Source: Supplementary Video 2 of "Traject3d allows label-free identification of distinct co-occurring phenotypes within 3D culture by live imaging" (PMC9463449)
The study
The authors grow PC3 human prostate cancer cells and PC3-derived sublines as 3D spheroids from single cells on a thin layer of Matrigel. They image them label-free by phase contrast (IncuCyte, 10x, hourly), segment and track each object, and use size, shape and movement to assign it at each time point to one of 16 data-driven states (A-P). Recurring sequences of states are grouped into numbered trajectories.

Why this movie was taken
It is one of a set of 23 animations, one per trajectory. Panels, left to right: motif of state letters (letter height = proportion of the group's objects in that state, 12-h intervals); PCA map of the states drawn as representative outlines, with grey lines for transitions between states and circles for staying in a state (greyscale = proportion); phase image of one spheroid chosen computationally as representative, its outline coloured by state; plot of Area, Displacement and DistanceTraveled against frame number. State colours match across panels. Printed clock 1 to 96 hrs; no scale bar is visible. The subline of this spheroid is not stated.

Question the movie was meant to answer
How do the state, size, shape and movement of spheroids in this trajectory behave over four days?

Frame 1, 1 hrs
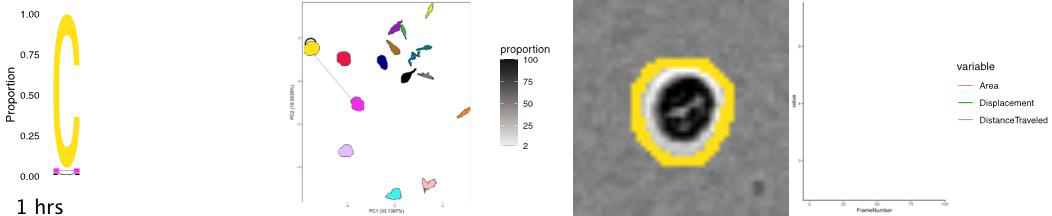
The system is a PC3 prostate cancer spheroid, meant to arise clonally from one cell resting on a thin bed of Matrigel, a basement-membrane gel rich in laminin and collagen IV. In such cultures, growth depends on division, while shape reflects a balance: cell-cell adhesion and cortical actomyosin tension pull the cells into a ball, and integrin-based grip on the matrix with actin-driven protrusion spreads them or sends out invasive spindles. Adhesion is not simply a brake in this line: PC3 cells lack alpha-catenin, and their N-cadherin contacts were found to support collective invasion in Matrigel (PMC3554680). PC3 cells are heterogeneous, and known sublines differ in which side of this balance wins. The experiment asks which course objects in this trajectory follow over four days, through outline, area and movement; it does not measure the molecules behind them.

At the first time point the object is compact and rounded, with a smooth, slightly oval edge, a bright phase halo and no visible protrusion, as expected if cortical tension and cohesion outweigh spreading. Faint bright ridges inside could be cell borders or just phase texture, so I cannot tell whether it is one cell or a few. The group is nearly uniform: state C holds almost all objects, and the map shows mainly staying in C, with a faint link to one other rounded state. Growth and movement traces have not begun.

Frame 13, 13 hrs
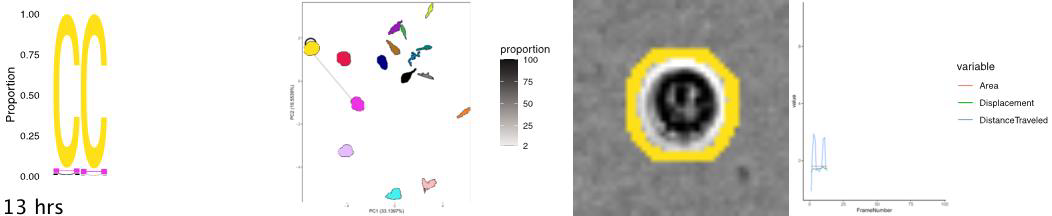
The spheroid holds its rounded form through the first 12 hours without spreading or invasion, while it slowly enlarges. The area inside its outline, halo included, grows by about a fifth, with no lasting protrusion, so this is probably ordinary cell growth before a division, although slight flattening could add to it. Cohesion and cortical tension probably still outweigh matrix-driven spreading. The plotted Area trace stays nearly flat over the same hours, so it probably does not follow this one object's outline closely. Half a day is also short compared with the roughly one-day or longer doubling time known for PC3.

Inside, the contents are not static: the bright ridges take a new arrangement every couple of hours. If they mark cell borders, cells may be shifting or rotating within a constrained ball; organelle movement or focus changes could look the same. DistanceTraveled spikes near 3 and 10 hrs without a matching rise in Displacement. The same spikes occur at the same hours in spheroids of other trajectories, so they are probably shifts of the whole plate or field, and they say nothing about this spheroid's behaviour. Relative to a nearby speck it moves by only about a third of its own diameter. The second motif position is again almost entirely C, so this stability is shared across the group.

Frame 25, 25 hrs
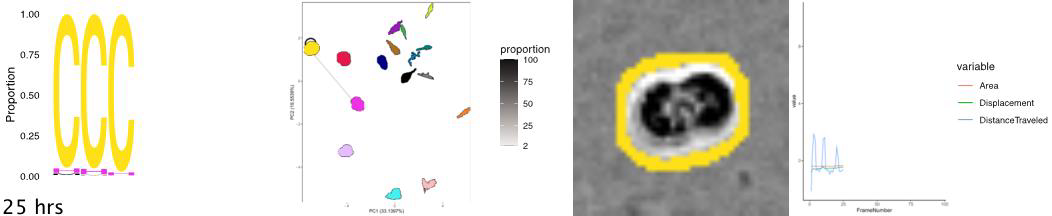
The spheroid probably makes its first division here, turning one rounded cell into an attached pair, and it briefly leaves state C as it does so. It stays circular until 20 hrs, by which time the area inside its outline has grown about 40% since the start, as a cell growing before division would. It is irregular at 21-22 hrs, and at 23 hrs is elongated with two dark lobes and a waist. At 24 hrs a bright line crosses the waist between two round lobes and the spheroid is classified as H, for this hour only; the doublet is back in C at 25 hrs. The sequence fits cytokinesis, in which an actomyosin ring pinches the cell in two, although neither chromosomes nor the ring is resolved. Two cells that were stacked and then slid side by side could look similar. If this was a division, the earlier shifting ridges were more likely organelles or phase texture within one cell than cell borders.

The two lobes stay pressed together within one halo, so adhesion probably holds them, with no invasive protrusion. The step to H therefore records a change of outline, not escape from the cluster. The DistanceTraveled spike near 20 hrs is shared with other trajectories at the same hour and starts before the lobes appear, so it is probably a field shift rather than a jump of this centroid. The group remains almost entirely C.

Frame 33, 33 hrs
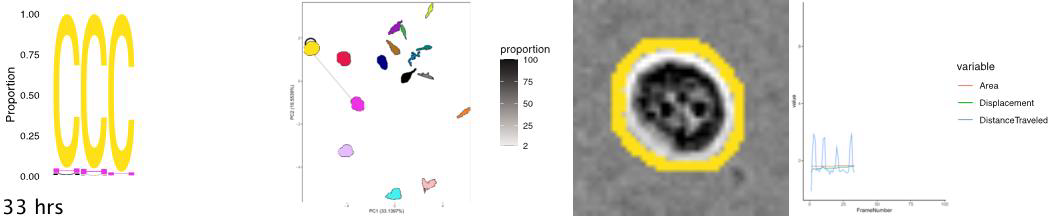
The two-lobed object pulls back into a ball, so cohesion and cortical tension seem to win again soon after the reshaping. The waist seen at 25 hrs is gone by 26 hrs, and at 33 hrs the body is a broad oval with one flatter, slightly dented side. If the lobes were daughter cells, they have probably compacted by widening their shared contact, or rolled so that one overlies the other; dividing epithelial-type cells commonly re-adhere in this way. A single cell that deformed and recovered remains possible, because the internal texture still does not resolve cell borders.

From 29 to 32 hrs a thin layered crescent lies along one side of the dark body, then largely disappears. It could be a partly hidden neighbouring cell, a transient surface bulge or a focus effect. The notch at 29 hrs is mainly in the drawn outline, where the halo is dim, and lasts too briefly to count as invasion.

The outline now encloses about three quarters more area than at the start, so the object keeps growing although the plotted Area creeps up only slightly. DistanceTraveled spikes near 30 hrs, at the same hour as in other trajectories, which points to a shift of the field. Displacement stays nearly flat, so there is no sign of migration.

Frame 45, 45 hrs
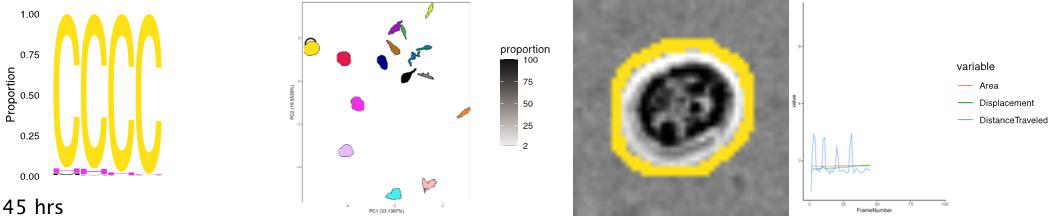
The spheroid stays compact while it keeps growing, so cohesion and cortical tension probably still hold its surface round. Its outline shifts between nearly circular and slightly oval, and a notch at 39 hrs is gone by 41 hrs, leaving no lasting protrusion. The outline enlarges by about a fifth over these 12 hours and now encloses about twice its starting area, far more than the plotted Area trace suggests. That could be cell growth, a hidden division, or slight flattening onto the Matrigel. Because this is a projected outline, cells added above or below would barely enlarge it.

The internal ridges still rearrange between views, without resolving cell borders. The layered crescent that I said had largely disappeared returns in many views between 35 and 45 hrs, mostly on the lower side. That makes a one-off bulge less likely, but an overlapping cell or phase fringes from a thick edge both remain possible.

DistanceTraveled shows no new large spike after 31 hrs and Displacement stays nearly flat. A nearby speck also keeps almost the same distance from the spheroid, so it remains in place on the gel. The group becomes even more uniformly C, and the faint link to the other rounded state drops out.

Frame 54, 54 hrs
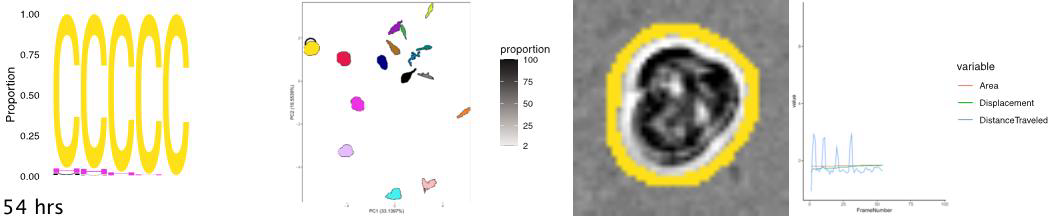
The spheroid reshapes again while staying cohesive, and it now looks more like a small cluster than a single rounded cell. It is nearly circular at 47 hrs, elongates at 48 hrs, and at 49 hrs has two lobes with a waist. It closes into a smooth oval by 51 hrs, then is notched and lobed again at 54 hrs, with brighter internal clefts. The return of lobes about a day after the first episode strengthens the multicellular reading I had weakened at 33 hrs. A new division is possible, given PC3's known doubling time, but existing cells rolling over one another would look similar, and no furrow or chromosomes are resolved.

The long axis also changes direction between 49 and 53 hrs, which could be rotation of the cluster, though sampling is too sparse to prove it. Each waist soon closes, so adhesion and cortical tension probably recompact the cells. Area creeps up only slightly, Displacement and DistanceTraveled stay low, and the group is almost wholly C: rearrangement without invasion or migration.

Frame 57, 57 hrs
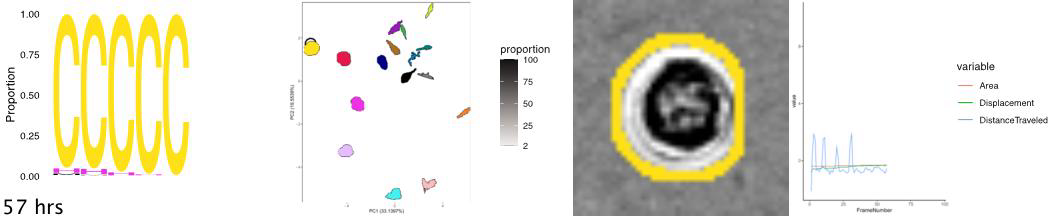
The spheroid recompacts within about three hours, pulling its lobes back into a tight ball, as after the lobed episodes near 25 and 49 hrs. The notched cluster becomes a tilted oval with only a shallow waist at 55 hrs, is nearly round by 56 hrs, and at 57 hrs is a smaller, smooth dark disc inside a broad halo. Loss of material is not evident, so the cells have probably drawn together and stacked upward, through widening cell-cell contacts and actomyosin tension; a focus change could exaggerate the shrinkage. A single cell rounding for mitosis would look similar, but no chromosomes are resolved.

The layered crescent is clearest at 56 hrs, as the body rounds, and follows much of its edge. This favours phase fringes from a thick, curved edge over a separate overlapping cell, without excluding one.

The plotted Area does not dip with the outline, so that trace may be smoothed or averaged. DistanceTraveled stays low, and the group remains almost wholly C: reversible reshaping, not spreading or invasion.

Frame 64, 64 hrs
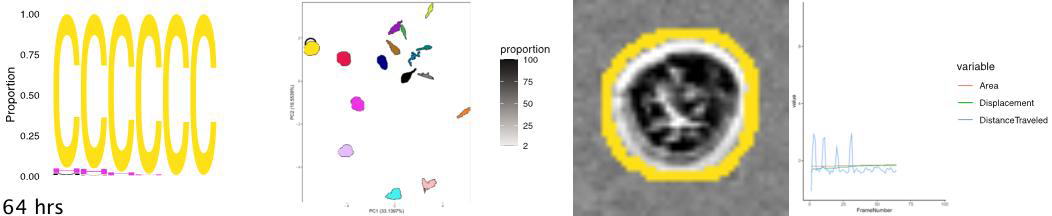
The spheroid now looks like several cells packed into one ball, with cohesion holding the outer edge round while its contents rearrange. At 58 hrs a bright line crosses the body and meets a small notch at the edge, as a cell-cell border would. From 62 to 64 hrs bright ridges converge on a spot, first as a cross and then as shifting branches, which fits three or more cells meeting at a junction. The spot could also be a small gap or a phase focusing effect; a lumen cannot be claimed.

The cells may be rotating or sliding past one another, or a division may have added borders, but no mitotic sequence is resolved. The small disc at 57 hrs re-expands within an hour, so I overstated it as recompaction; orientation or focus could explain much of it. The layered crescent keeps changing sides, favouring edge fringes over a fixed neighbour.

Area still rises only slightly, DistanceTraveled stays low, and the sixth motif position is almost wholly C: internal reorganization without invasion.

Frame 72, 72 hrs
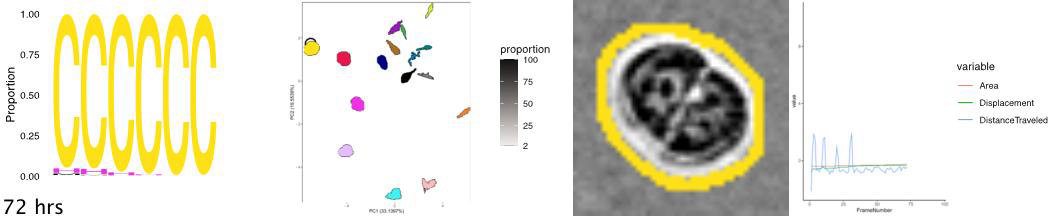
The spheroid elongates into an oval with what is probably a cell-cell interface across its middle, the clearest evidence so far of separate cells held together. It stays nearly round to 69 hrs, with only brief notches; at 70 hrs a cleft enters from the right side, and by 71 hrs the body lengthens with a line setting off one side. At 72 hrs a bright line spans the short axis and meets a shallow dent at each end, as an adhesive contact between two cells or two groups would. Ringed dark spots lie in both halves and could be nuclei or vesicles.

A recent division could have made this contact, but no rounding or furrow is resolved, and rotation could have brought an existing contact edge-on. Elongation has now recurred about daily, and the outline encloses nearly three times its starting area. That fits cells dividing roughly once a day, but ovals also appear at other hours, so elongation alone cannot count divisions. The single dominant line makes my reading of three or more cells at 64 hrs less secure.

Plotted Displacement and DistanceTraveled stay low, and the spheroid remains C without protrusions.

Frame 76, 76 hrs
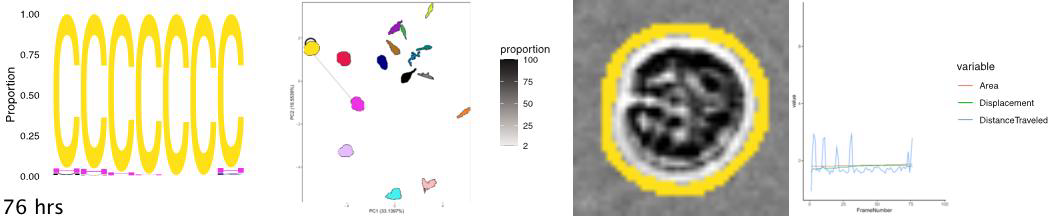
The spheroid may turn as a cohesive body while it rounds up from the oval. Its edge notch, where cell-cell contacts seem to reach the surface, steps counter-clockwise from the upper right at 72-73 hrs to the top at 74, the upper left at 75 and the left side at 76, where a bright cleft runs inward and branches. That is about 120 degrees in four hours, and it continues a climb from the right side that began at 70 hrs, so the steps are unusually orderly. Other epithelial spheroids, such as mammary acini, are known to rotate (PMC4686989), probably by crawling coupled across cell junctions. However, the texture inside does not turn in step with the notch, so a surface contact travelling around the ball, or separate notches opening in sequence, is as likely as rigid rotation.

The single line across the middle breaks into several ridges, reviving the reading of more than two cells. The pale centre at 75 hrs is gone an hour later, so it is probably a change of focus or orientation, not a lumen.

DistanceTraveled spikes at 73 hrs and rises again at 76 while Displacement stays flat. Other trajectories show the same rises at the same hours, so these are probably field shifts and not a record of the turning. The faint link from C to the other rounded state returns, but C still dominates.

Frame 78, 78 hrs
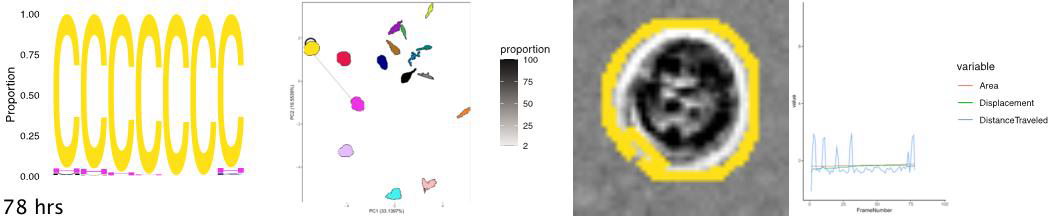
The spheroid closes its surface notch and stays compact, with its contents still rearranging, so cohesion and cortical tension probably draw the edge smooth again. The cleft that opened on the left at 76 hrs is reduced to a bright inner streak by 77 hrs, and by 78 hrs the body is a slightly tilted oval with only a shallow dent on its upper left. The streak stays on the left at 77 hrs rather than continuing counter-clockwise, so any rotation has paused or the earlier notches were separate openings; I now hold the rotation reading less firmly.

The branching ridges give way to paler material around dark central spots, which could be nuclei, vesicles or phase texture. The kink in the lower-left outline is probably a segmentation effect, because the body beneath it is smooth and sends out no protrusion; similar kinks appeared on the same side at 4, 21 and 29 hrs.

DistanceTraveled peaks near 77 hrs and then falls back, in step with other trajectories, so the peak is probably another field shift. Displacement stays nearly flat and no protrusion forms, so the spheroid shows no sign of migrating or spreading.

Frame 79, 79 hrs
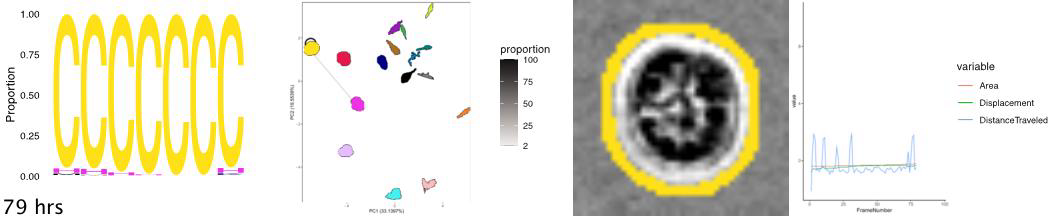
The spheroid keeps its rounded, cohesive form over this hour while its contents rearrange again. The pale interior with dark central spots gives way to a branching network of bright ridges, with arms running from the middle toward the left side and the upper right. These could be borders between several packed cells, which would fit the multicellular reading. However, so complete a change of pattern within an hour could also come from a small roll of the cluster or a focus shift, and the arms cannot be matched to the earlier ridges, so they show neither a division nor a direction of rotation.

The shallow upper-left dent is no longer evident and no protrusion appears, so cortical tension and adhesion probably still dominate at the surface. The lower-left outline kink disappears without a matching change in the body, supporting a segmentation effect. Area and Displacement remain nearly flat and DistanceTraveled is back near baseline, so there is still no sign of spreading or migration.

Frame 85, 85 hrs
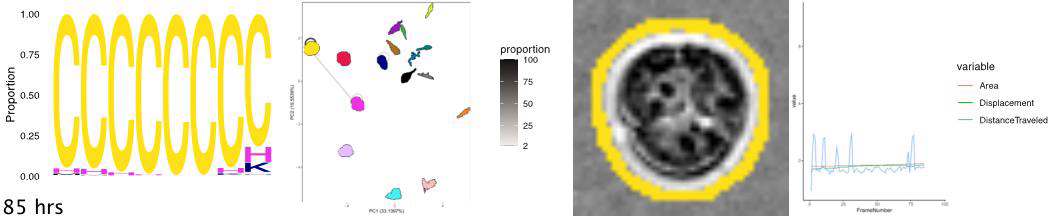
The spheroid now most resembles at least three cells held in one ball, with cohesion keeping the surface closed as their arrangement changes. It tilts into an oval at 80 hrs and opens a deep lower-left notch at 81 hrs, then rounds up by 82-83 hrs, so adhesion and cortical tension probably reseal the edge. Bright lines meet near the centre at 83 hrs and again, after a tangled view at 84, as a Y at 85 hrs. The Y separates three regions containing dark spots, possibly nuclei or vesicles. This strengthens the multicellular reading, though rolling or focus could alter the pattern and no division is resolved. The dent at 81 hrs lies in the body itself, unlike the outline kink at 78, where the body was smooth.

The ball also enlarges: its outline encloses nearly a fifth more area at 85 hrs than at 79, and about three and a half times the starting area. Cell growth, a hidden division or flattening could each contribute. Plotted Area, Displacement and DistanceTraveled remain low. Across the group, however, the eighth motif position drops to roughly four-fifths C, with about a tenth H and less K: a minority now has a different size, shape or movement profile, which this spheroid, still in C, does not join.

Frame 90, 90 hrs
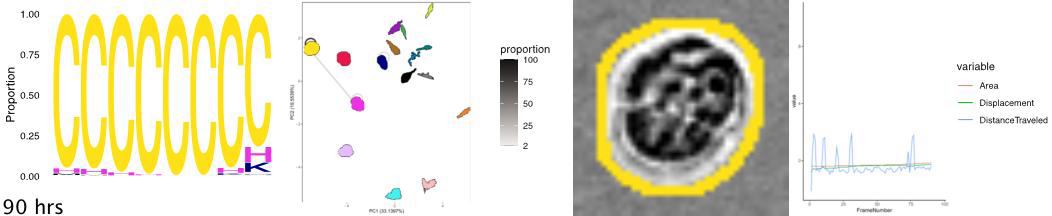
The spheroid gives its clearest sign yet of being several cells held in one cohesive ball. It is nearly round at 86 hrs and dented on the upper left at 87. At 88 hrs, bright clefts run inward from edge notches at the top and right and meet near the middle, outlining an upper-right lobe with a ringed dark spot, probably a nucleus or vesicle. Surface notches continuous with the inner lines fit real cell borders better than phase texture, strengthening the reading of at least three cells.

The top notch closes by 89 hrs and another cleft enters from the left at 90, so contacts probably shift while adhesion and cortical tension keep the cluster together. A dark spot stays at the upper right from 87 to 90 hrs; if it is the same structure, cells are sliding locally rather than turning as one body. No division is resolved.

Area rises only slightly, Displacement and DistanceTraveled stay low, and no protrusion appears: this spheroid remains in C.

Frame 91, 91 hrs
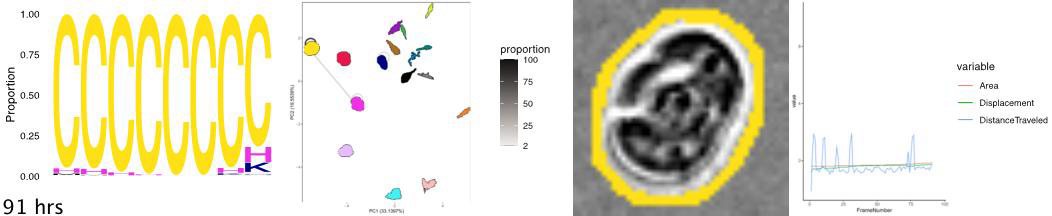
The spheroid loosens along one cell-cell boundary while staying cohesive elsewhere. The left cleft, a thin line at 90 hrs, becomes a broad bright gap opening onto a surface notch at nearly the same place. A bright band continues from it, curving up and to the right beneath the upper edge, where a shorter pale strip already lay at 89-90 hrs, so that a cap-like region is set off from the rest. Because the cleft persists and extends over two hours, it is more likely a real border than passing texture. The cap is probably one cell or a small group shifting against its neighbours as tension at that contact changes, although tilt or focus could widen the band.

The body also lengthens into a tilted oval. A ringed dark structure now lies near the centre, possibly a nucleus or vesicle, while the dark spot at the upper right is still present, a little nearer the upper edge. If it is the same structure as at 87-90 hrs, the upper right has stayed put while the left side opened, which favours local sliding over the whole ball turning. No division is resolved. Area, Displacement and DistanceTraveled barely change, and no protrusion forms, so this is still internal rearrangement within C.

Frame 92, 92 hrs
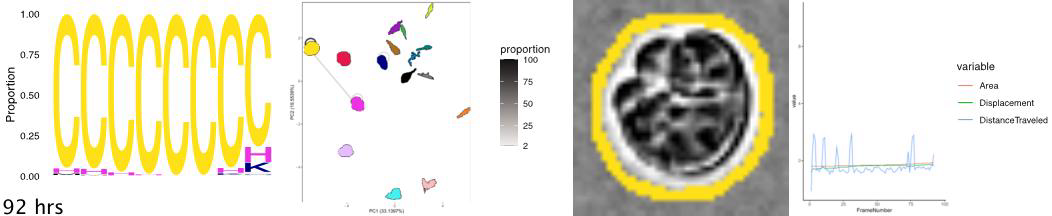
The spheroid draws itself back into a nearly round ball within the hour, narrowing the gap that had opened on its left side, and its cells now look more separately outlined than before. The tilted oval is gone. A clear notch remains on the upper left and a second one opens at the top, and pale bands run inward from both, setting off a small lobe between them. The loosening at 91 hrs was therefore brief in extent but has not fully sealed; it is probably a contact being remodelled, or a change in the cluster's tilt, rather than a cell starting to detach.

Inside, the curved band and central ringed structure are replaced by a straight bright line across the middle and right, which meets the bands from the two notches near the centre. Clefts that start at surface notches and join inside fit borders between at least three packed cells better than phase texture does. The small lobe and the compartment beside it may be the earlier cap now divided by a cleft, but a roll or focus shift remains possible and no division is resolved. The layered crescent reappears along the lower-right edge, as expected of fringes from a thick, curved rim. Area and Displacement stay nearly flat, and no protrusion forms.

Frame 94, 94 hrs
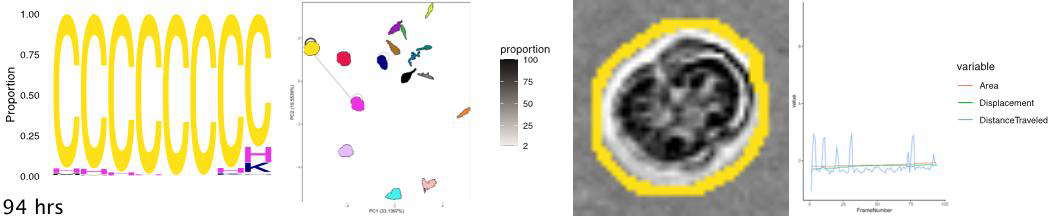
The spheroid keeps rearranging inside a closed, cohesive surface, with one contact on its upper left probably persisting while the rest of the pattern changes. The straight line across the middle disappears by 93 hrs, leaving a short, bright Y just inside the upper-left edge, as a junction of three cells might look. By 94 hrs a thin cleft runs inward from a notch there, near the notches seen at 92. Its recurrence in nearly the same place favours a real border, perhaps opening and closing as tension at that contact varies, though tilt or focus could alter it too.

The layered crescent shifts from the lower right to the top and right, and at the top it broadens into a pale cap that starts at this notch. I had favoured edge fringes; a cap bounded by a notch makes a partly overlapping cell more plausible again, but does not prove one.

DistanceTraveled rises slightly near 92 hrs and falls back, as it does at the same hour in other trajectories, so it probably reflects a field shift rather than jostling of this spheroid. Area and Displacement barely change, and no protrusion or invasion appears.

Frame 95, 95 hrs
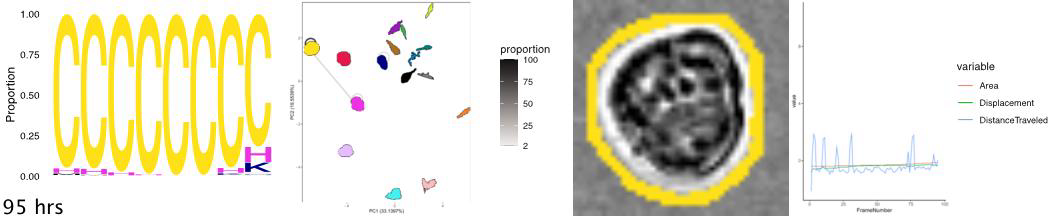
The spheroid reseals its surface once more: the upper-left notch closes, and a dark rim now runs nearly unbroken around that side. Adhesion and cortical tension probably draw the neighbouring cells back together there. A short pale strip still runs inward from just beneath the top edge, about where the pale cap begins, so the contact I inferred at 94 hrs may persist in a closed form, although tilt or focus could also hide the notch.

The layered crescent stays along the top and right side for a second hour. That persistence is compatible with a partly overlapping cell, but fringes from a thick, curved rim would look the same.

Inside, small dark spots ringed by bright material gather in the upper half, while the lower half turns more even. The spots could be vesicles, nuclei or gaps between cells; they show neither a division nor a lumen. Area, Displacement and DistanceTraveled barely change and no protrusion forms, so the spheroid nears the end of four days still compact and in C.

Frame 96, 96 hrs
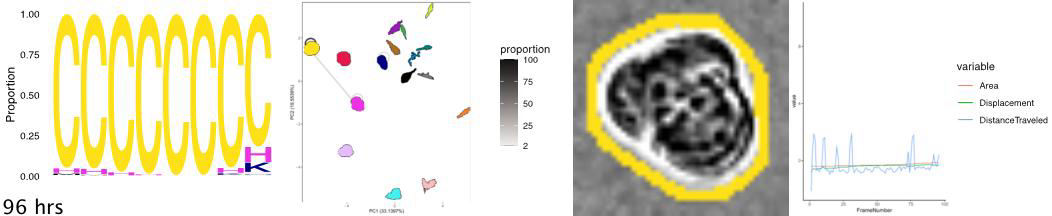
The spheroid ends the four days as it has spent most of them, reshaping while staying cohesive. In the last hour it goes from nearly round to a tilted oval, with the upper-left part set off as a lobe by a dent on the lower left, from which a pale strip runs inward. This could be a cell-cell border reaching the surface as neighbours shift, though a roll of the cluster could expose it too. Bright ridges now converge near the centre between several dark spots. That fits packed cells, but cannot give a cell count or show a division or lumen.

The layered crescent persists along the right side for a third hour, still compatible with either an overlapping cell or rim fringes.

Over 96 hours the outline, halo included, comes to enclose about 3.6 times its starting area with no lasting protrusion, so the spheroid has grown substantially and as a compact body. Division is the likely main source, although flattening could contribute. The plotted Area rises only slightly, so it does not describe this object's growth. Displacement stays nearly flat, and the DistanceTraveled spikes are shared with other trajectories. Cohesion and cortical tension probably outweigh spreading throughout. Apart from one hour in H at 24 hrs, the spheroid stays in the compact state C, which here accommodates growth and is not arrest.

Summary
A PC3 spheroid on Matrigel grows by division, while cell-cell adhesion and cortical tension hold it together against the matrix grip and protrusion that drive spreading. Here cohesion probably wins throughout, though no molecule was measured. At 1 hr the object is small, smooth and round. It enlarges by about 40% to 20 hrs, then takes on a two-lobed form at 23-25 hrs, probably a first division. At 24 hrs it is classified as H, its only hour outside C. The waist is gone by 26 hrs. Lobes return at 49-50 and 54 hrs and close by 57. From about 58 hrs, internal clefts and edge notches increasingly suggest several packed cells (72, 85, 88, 91, 92 hrs). Notches close or shift within hours, and no lasting protrusion forms by 96 hrs.

The spheroid grew substantially. At constant magnification its outline, halo included, encloses about 2.1 times the starting area by 45 hrs and about 3.6 times by 96 hrs. If it stayed spherical, that would be roughly a sevenfold gain in volume. The plotted Area barely rises and misses the lobing at 54 hrs and the shrinkage at 57, so it is probably scaled and averaged across the group.

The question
The movie answers this partly. State is clear: the group stays almost entirely C for seven 12-h intervals, with a faint link to H early and late, then falls to about four-fifths C as H and K appear (shown from 85 hrs). The representative spheroid keeps the C outline except at 24 hrs, when the doublet is most drawn out. Its shape stays compact and rounded, with reversible notches and ovals (54, 76, 91, 96 hrs). Size increases steadily in the images, which the Area trace hides. Movement is low: Displacement is nearly flat, and the spheroid shifts by less than half its early diameter relative to a nearby speck over 60 hours. The DistanceTraveled spikes near 3, 10, 20, 30, 73 and 77 hrs recur at the same hours in other trajectories' movies, so they are probably plate or field shifts and not migration. One spheroid, no scale bar and unexplained plot scaling limit quantitative claims.

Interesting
1. The spheroid more than triples its projected area and gains internal clefts while staying in C but for one hour. Division with retained cohesion could explain this; I am confident of enlargement, less so of division, since flattening could contribute. A nuclear reporter and 3D imaging would count cells and measure volume.

2. Lobes and notches open and close within hours, and one notch travelled about 160 degrees around the edge at 70-76 hrs. The interior texture did not turn with it, so contacts remodelling under actomyosin tension explain it as well as rotation does. Reshaping is well supported; its cause is uncertain. Membrane-labelled imaging every few minutes, with myosin inhibition or N-cadherin blocking, would test this.

3. H and K become a sizeable minority of the group only in the last interval, while this spheroid touched H during its two-lobed hour. A brief H may therefore mark elongation as cells divide or slide apart, whereas the late shift may mean a size threshold, merging or mis-segmentation. I am confident of the shift and the single H hour, not their meaning. Reviewing the raw tracks, imaging longer and comparing cadherin levels in leavers and stayers would separate these.

